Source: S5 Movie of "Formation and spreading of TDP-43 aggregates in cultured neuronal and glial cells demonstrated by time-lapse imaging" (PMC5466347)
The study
The authors differentiate a rat neural stem cell line (1464R, from adult brainstem) into neurons and glia with retinoic acid, use adenoviruses to express fluorescently tagged human TDP-43 (full-length wild type and a C-terminal fragment, residues 208-414), and film the living cells with or without proteasome inhibition.

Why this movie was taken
It is a tag control. Other movies used DsRed-tagged TDP-43; here both forms carry EGFP. The cells are 1464RTBB3pSirius-derived neurons (blue Sirius under the tubulin beta III promoter, captured only once before filming) given 0.5 µM MG-132, a proteasome inhibitor, just before imaging. Green is EGFP-tagged TDP-43, wild type and fragment together, so the two cannot be told apart. The grey background appears to be transmitted light (not stated). Single panel, deconvolved widefield fluorescence, one frame every 15 min; printed clock runs from 0 to about 53 h. Scale bar 15 µm.

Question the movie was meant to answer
How do the distribution of EGFP-tagged TDP-43 and the state of the cells change over time under proteasome inhibition, if at all?

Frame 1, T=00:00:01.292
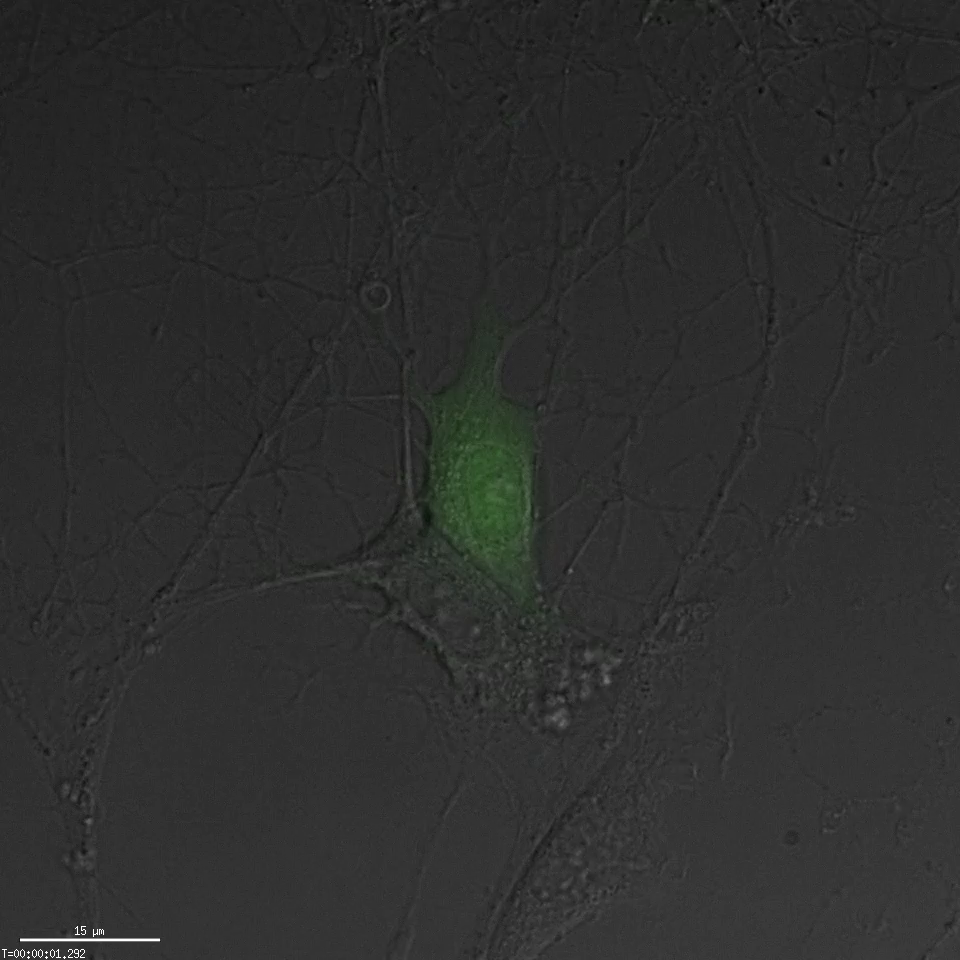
A neuron derived from the 1464R line is carrying extra human TDP-43, and MG-132 has just begun to block its proteasomes. TDP-43 is an RNA-binding protein that normally shuttles between nucleus and cytoplasm but resides mostly in the nucleus, where it regulates splicing. The 208-414 fragment lacks the nuclear localization signal and the first RNA-recognition motif but keeps the aggregation-prone glycine-rich tail, so it would be expected to stay largely cytoplasmic. Proteasomes and autophagy normally clear surplus and misfolded copies. With the proteasome route inhibited, the experiment asks whether the protein builds up, moves or condenses, and whether the cell tolerates it.

At the start, EGFP-TDP-43 is dim and diffuse through the cell body, somewhat stronger over the oval nucleus, and fades into the tapering base of the main process. This fits a mixture of nuclear full-length protein and cytoplasmic fragment, though the shared tag cannot separate them and a thicker nuclear region could also add signal. No bright inclusions stand out. The neuron looks intact, flat and attached, with its nuclear outline visible, amid a neurite meshwork. The adjoining cell shows little or no EGFP but is granular and vesicle-rich, so it may already be stressed.

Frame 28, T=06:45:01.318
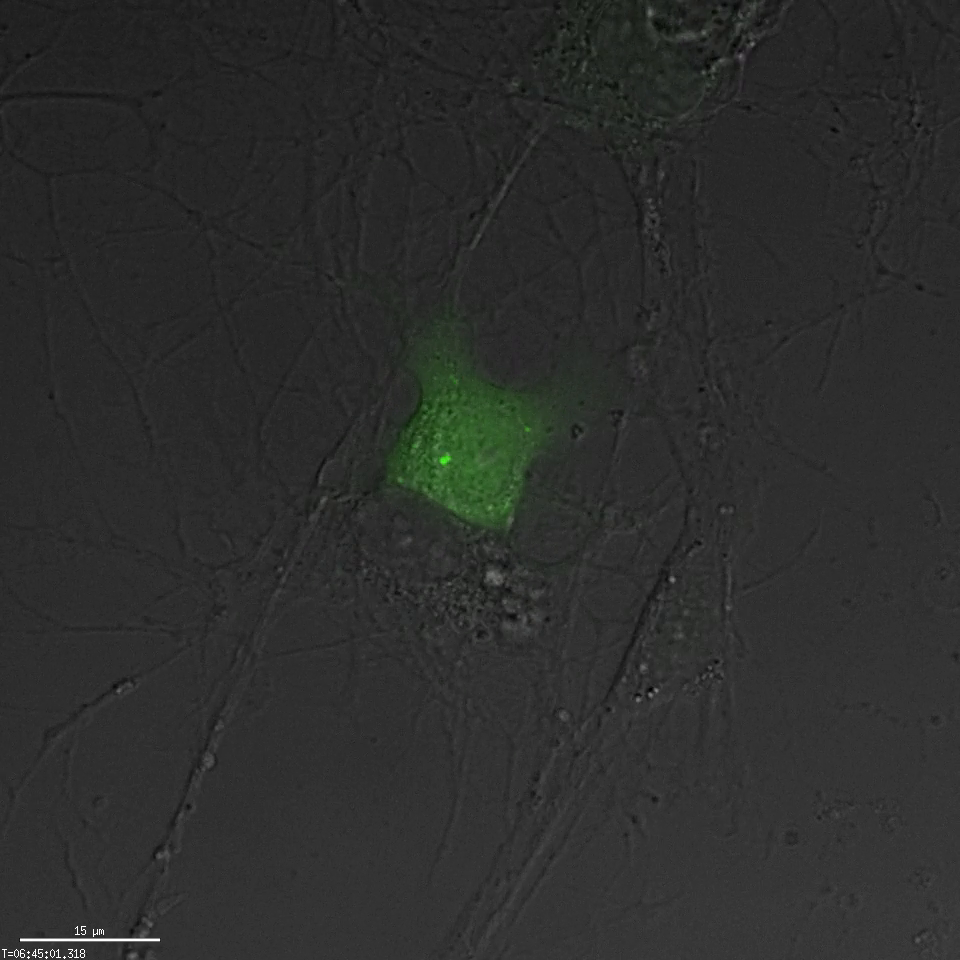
The neuron is now making or keeping EGFP-TDP-43 faster than it removes it, and some of the protein has condensed. Whole-soma signal climbs by about two-thirds in the first 2 h, then only slowly. Nuclear label levels off after 2 h while cytoplasmic label keeps creeping up, so the nucleus stands out less, though this does not establish nuclear export. At about 3.5 h a faint focus appears, and by 4.25-4.5 h a compact bright inclusion sits in the cytoplasm beside the nucleus. It persists to 6.75 h, with smaller puncta elsewhere in the soma. This delayed, local onset suggests that accumulating protein nucleated an aggregate once proteasomal clearance failed. The aggregation-prone fragment probably contributes, perhaps recruiting full-length protein; in neuroblastoma cells the same GFP-tagged fragment forms compact cytoplasmic inclusions while the full-length protein stays diffuse in the nucleus (PMC2941488). Dynein-driven collection into an early aggresome would also explain the juxtanuclear position, but a stress granule or autophagic vesicle remains possible. Continued viral expression could account for part of the diffuse rise.

The soma shortens and becomes more angular while staying attached, so the neuron is remodelling without evident death. A weakly labelled cell has moved into view nearby.

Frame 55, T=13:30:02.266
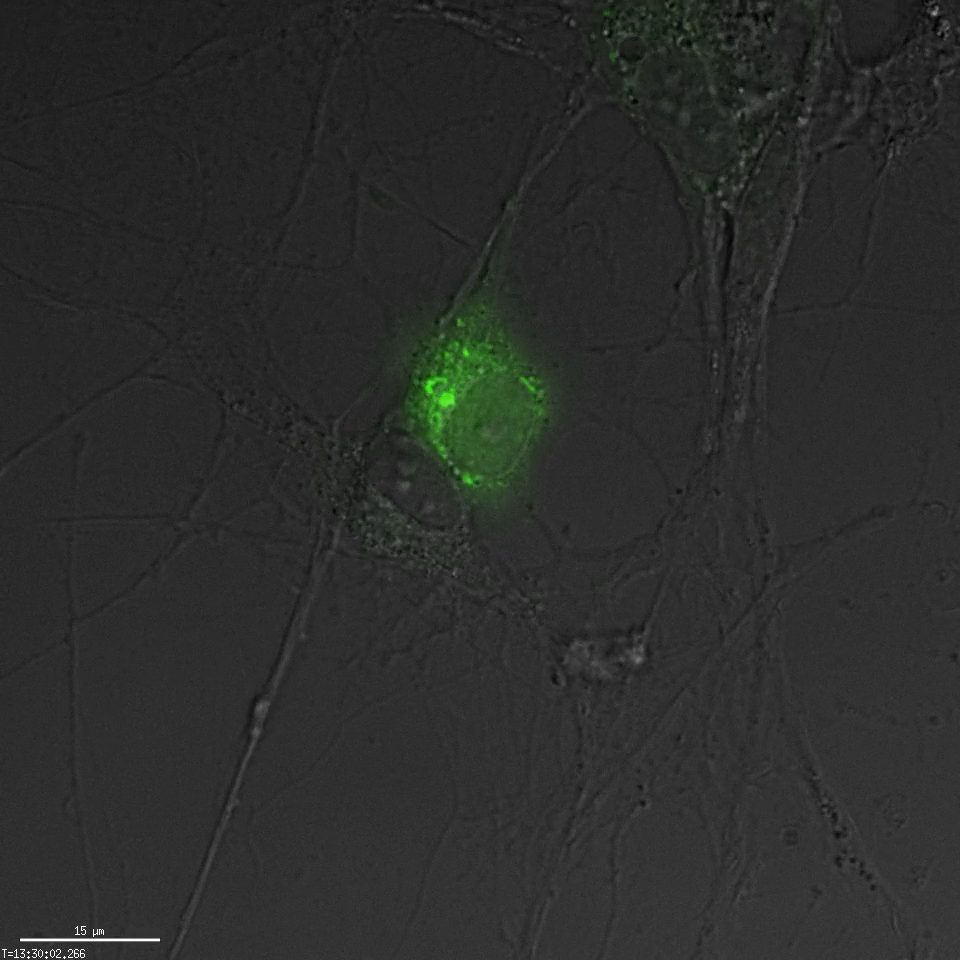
The neuron's cytoplasm is now filling with condensed EGFP-TDP-43, while its nucleus stays diffusely labelled and free of bright inclusions. The first juxtanuclear inclusion persists and enlarges. Small puncta gather on both flanks of the nucleus by about 9 h, and from 11 h larger foci join them, mostly on the inclusion's side, one looking curved or ring-like by 13.5 h. Many separate foci suggest repeated nucleation, with fusion or transport probably enlarging the main one. The crowding beside the nucleus fits aggresome-like collection, although protein coating or entering autophagic vesicles could look similar. Cytoplasmic label climbs by about 40% over the interval while nuclear label falls by about a quarter. The balance is therefore shifting to the cytoplasm mainly by build-up there; the modest nuclear decline could mean some protein is held outside, but focus or less cytoplasm above the nucleus could also produce it.

The soma rounds up and loses its side extension but keeps its main process, nuclear outline and nucleolus. Rounding would brighten it by thickening it, but cannot explain discrete foci. The vesicle cluster has moved away from the adjoining cell, whose nucleus looks intact, weakening my earlier suggestion that it was stressed.

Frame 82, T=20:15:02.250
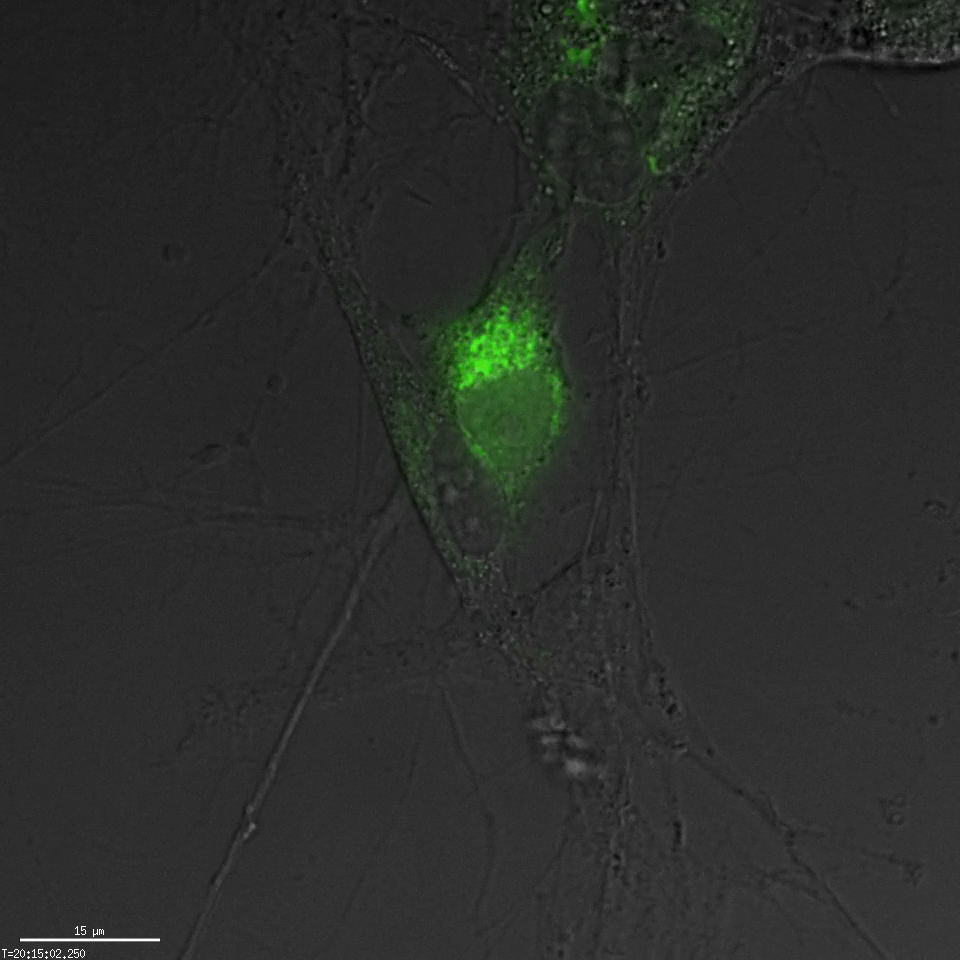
The neuron is gathering its scattered EGFP-TDP-43 condensates into one crowded zone between the nucleus and the base of the main process. Between about 14.5 and 17 h the foci along the nuclear flanks fade or thin while those on the process side multiply. By 20 h they form a cap against the nucleus, with the original inclusion still recognizable as the brightest spot on the nuclear border, so the cap has assembled around it. This polarized collection strengthens the aggresome-like reading: dynein probably carries small aggregates toward the centrosome, though its position is not shown. However, the cap is a mesh around dark, vesicle-sized gaps rather than a solid mass, so TDP-43 may be packed between, or coating, vacuoles or lysosomes. In other neurons, C-terminal TDP-43 fragments form amorphous, gel-like inclusions (PMC9171420).

The nucleus keeps diffuse label without inclusions and at a steady level, so nuclear depletion is not progressing. The neuron remains attached, with a shorter, broader process toward the approaching upper cells. Those cells now show brighter cytoplasmic foci, suggesting that condensation is not peculiar to one neuron. The weakly labelled adjoining cell elongates alongside, apparently viable.

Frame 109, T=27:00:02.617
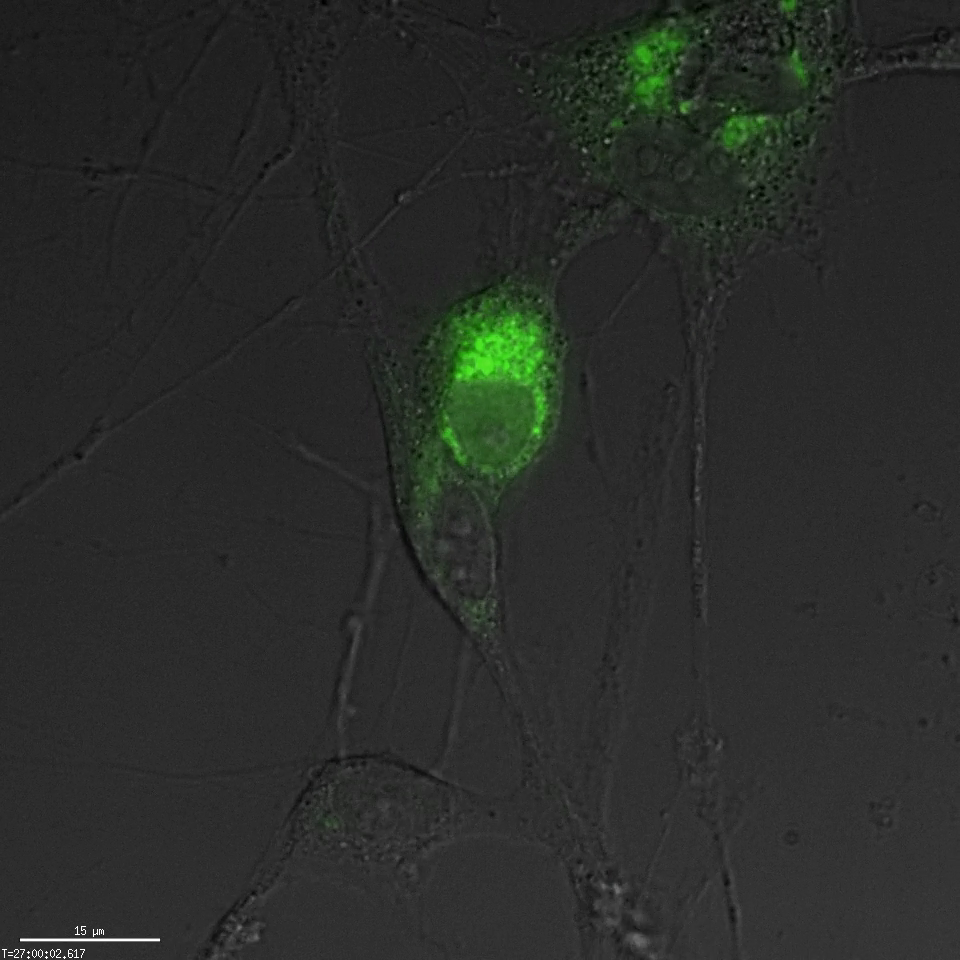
The neuron now concentrates its growing stock of EGFP-TDP-43 in one juxtanuclear store. Whole-soma signal rises by about a fifth and the bright cap broadens from roughly 47 to 71 µm² as it packs more closely, while nuclear label changes little. In a companion neuron under MG-132, where only the fragment carried EGFP, a very similar cap formed against a nucleus holding DsRed-tagged full-length protein. Much of this cap is therefore probably fragment, though the shared tag cannot show it.

The nuclear border facing the cap straightens by about 24.75 h, as if the mass presses on the nucleus, although cap material overlying it could look similar. Foci along the nuclear flanks strengthen again, so collection is not simply one-way: either new condensates still form, or rounding crowds the perinuclear cytoplasm.

Between about 21.5 and 24.75 h the soma withdraws its tapering ends and becomes ovoid, consistent with stress or weakened adhesion. It neither blebs nor fragments.

The upper cells' foci merge into larger patches beside nuclei with little EGFP, unlike this neuron's; they may express more fragment. Weakly labelled neighbours still move and extend processes.

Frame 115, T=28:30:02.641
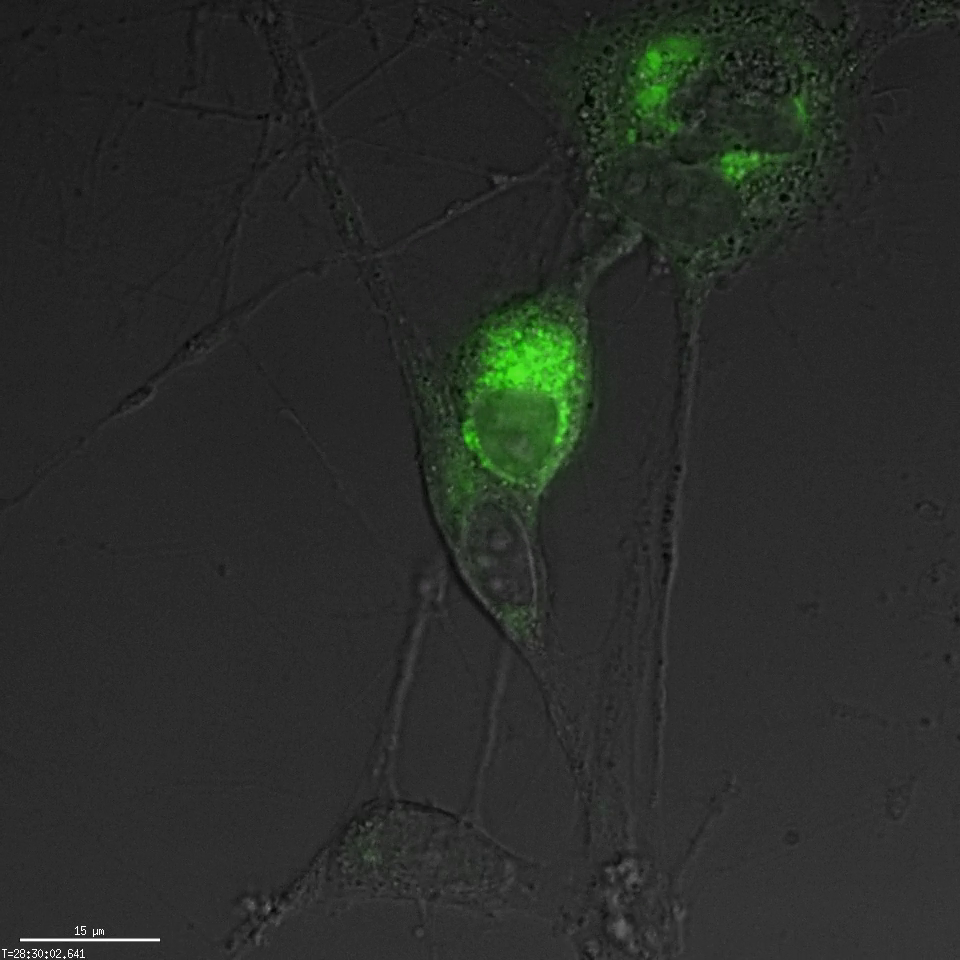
The neuron keeps its EGFP-TDP-43 store almost unchanged for these 90 minutes, while the cells around it rearrange their contacts. The cap travels with the nucleus as the soma shifts about 3 µm, and the flat face between them is maintained. This fits a cohesive mass anchored beside the nucleus, probably by the centrosome and cytoskeleton, rather than foci drifting loosely. The flanking foci also persist, and the nucleus stays evenly labelled.

The connection to the upper cells changes most: a granular, ill-defined strip becomes a shorter, straighter cord by about 27.75-28 h as the two somata draw closer. Contractile tension is the likely cause, although either cell could be pulling. The upper cells also pull in their spread margins and round up, and their patches stay beside weakly labelled nuclei. This suggests rounding is spreading beyond the neuron, perhaps as proteasome stress weakens adhesion, but these cells are vacuole-rich without clear blebbing or rupture. The weakly labelled cell below moves slightly away, still tethered by thin processes.

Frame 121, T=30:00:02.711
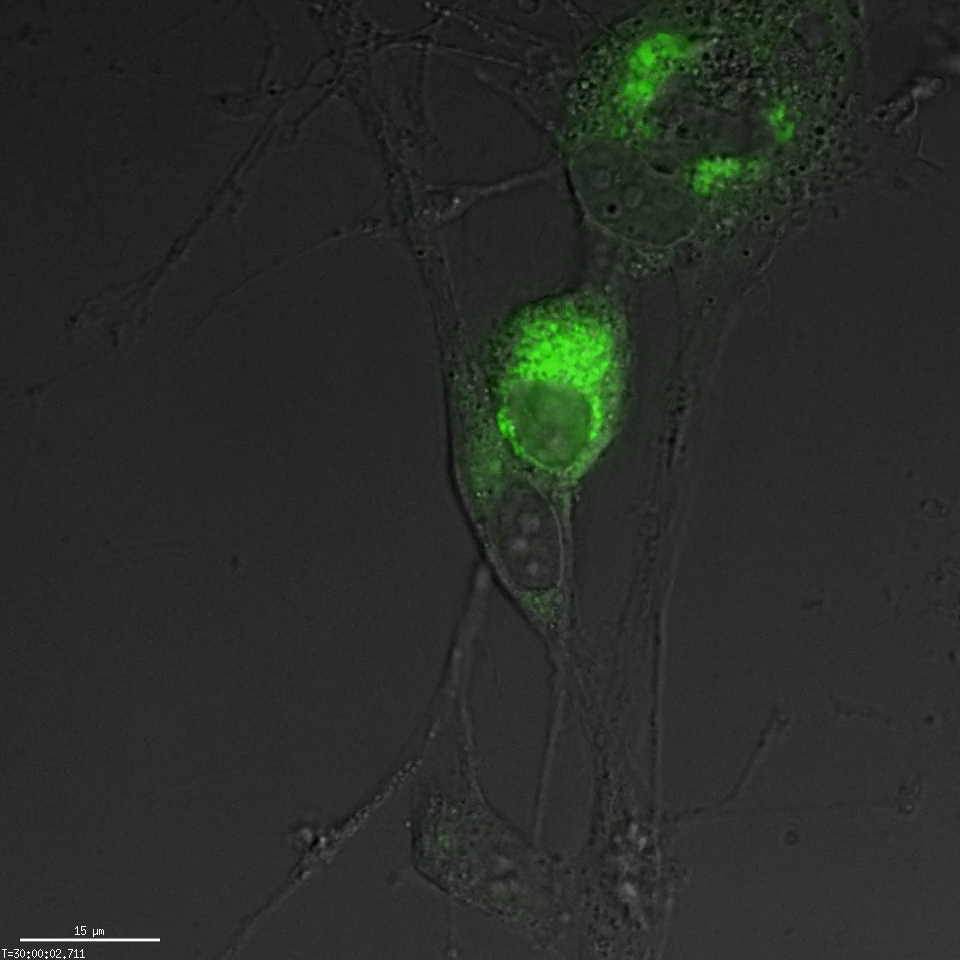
The neuron keeps its EGFP-TDP-43 in a stable juxtanuclear store while remaining mechanically active. The cap stays against the nucleus as the soma shifts roughly 4 µm, and looks slightly denser by 30 h. Continued supply or compaction could do this, but so could a thicker soma. The nucleus keeps its diffuse label without inclusions, so this interval again shows no nuclear depletion.

The connection to the upper cells shortens and broadens into a stubby bridge as the somata converge, supporting contractile pulling. The nearest upper nucleus swings toward the neuron, its outline and nucleoli clear, and the cell spreads a thin sheet around the base of its long process from about 29 h. This weakens my earlier suggestion that rounding was spreading; these cells are still remodelling their adhesions. Their TDP-43 patches become somewhat more compact but stay separate.

The weakly labelled lower cell translocates about 6 µm, drawing its body in and leaving a granular process behind. Its motility argues against general collapse under MG-132 so far.

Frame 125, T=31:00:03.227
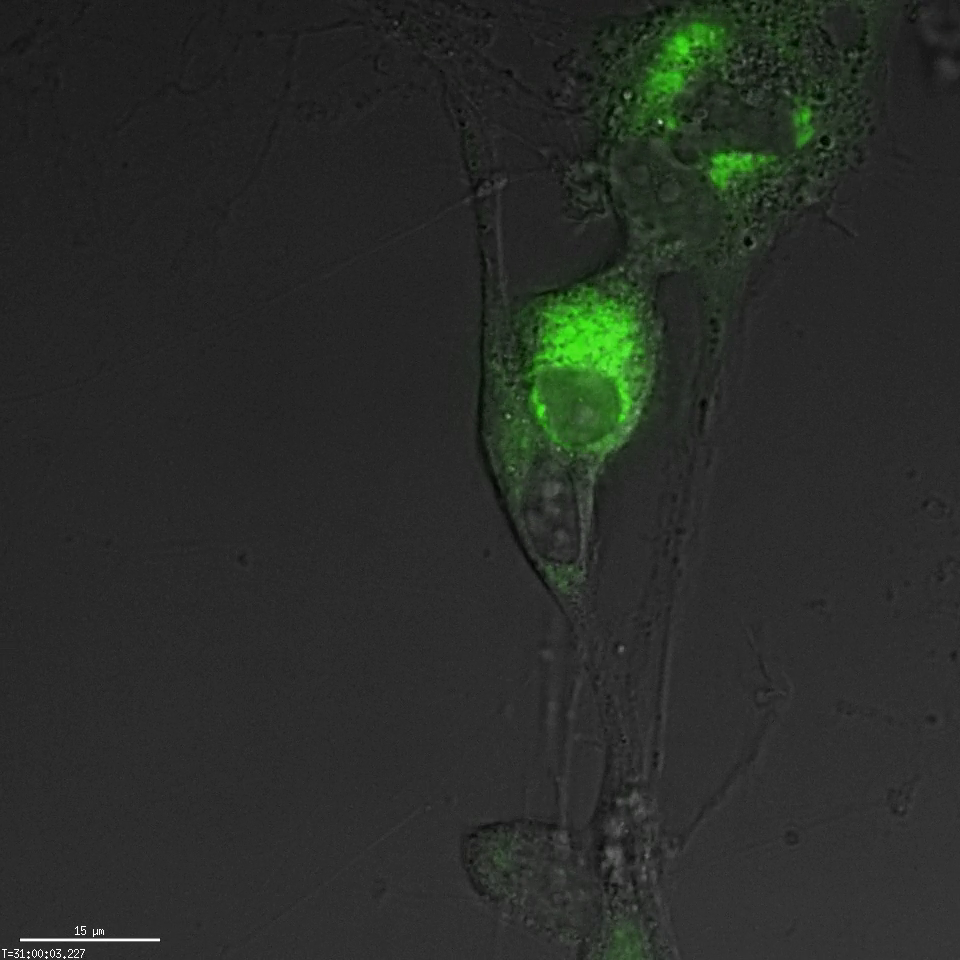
The cell cluster is losing its lateral anchorage while the neuron holds its EGFP-TDP-43 store intact. The side-reaching neurites withdraw progressively. A branched ending beside the upper cells shortens and disappears by about 30.75 h, and a granular swelling on the long lower process travels inward, leaving a faint strand by 31 h, probably a retraction fibre. In the last 15 minutes, as that side process lets go, the neuron jumps about 3.5 µm toward the upper cells, after moving only about 1 µm per 15 minutes or less before it, while loose debris stays put. This suggests that adhesions gave way under actomyosin tension and the neuron recoiled; a curled tuft beside the upper nucleus may be a collapsed neurite. Proteasome stress could weaken adhesion or microtubules, but ordinary remodelling could do the same.

The neuron's cap and flat nuclear face move together through this recoil, supporting a cohesive, anchored mass. Its nucleus stays diffusely labelled. The motile lower cell draws in its margin and becomes blunter, and another EGFP-positive cell enters below from about 30.5 h. No cell visibly ruptures.

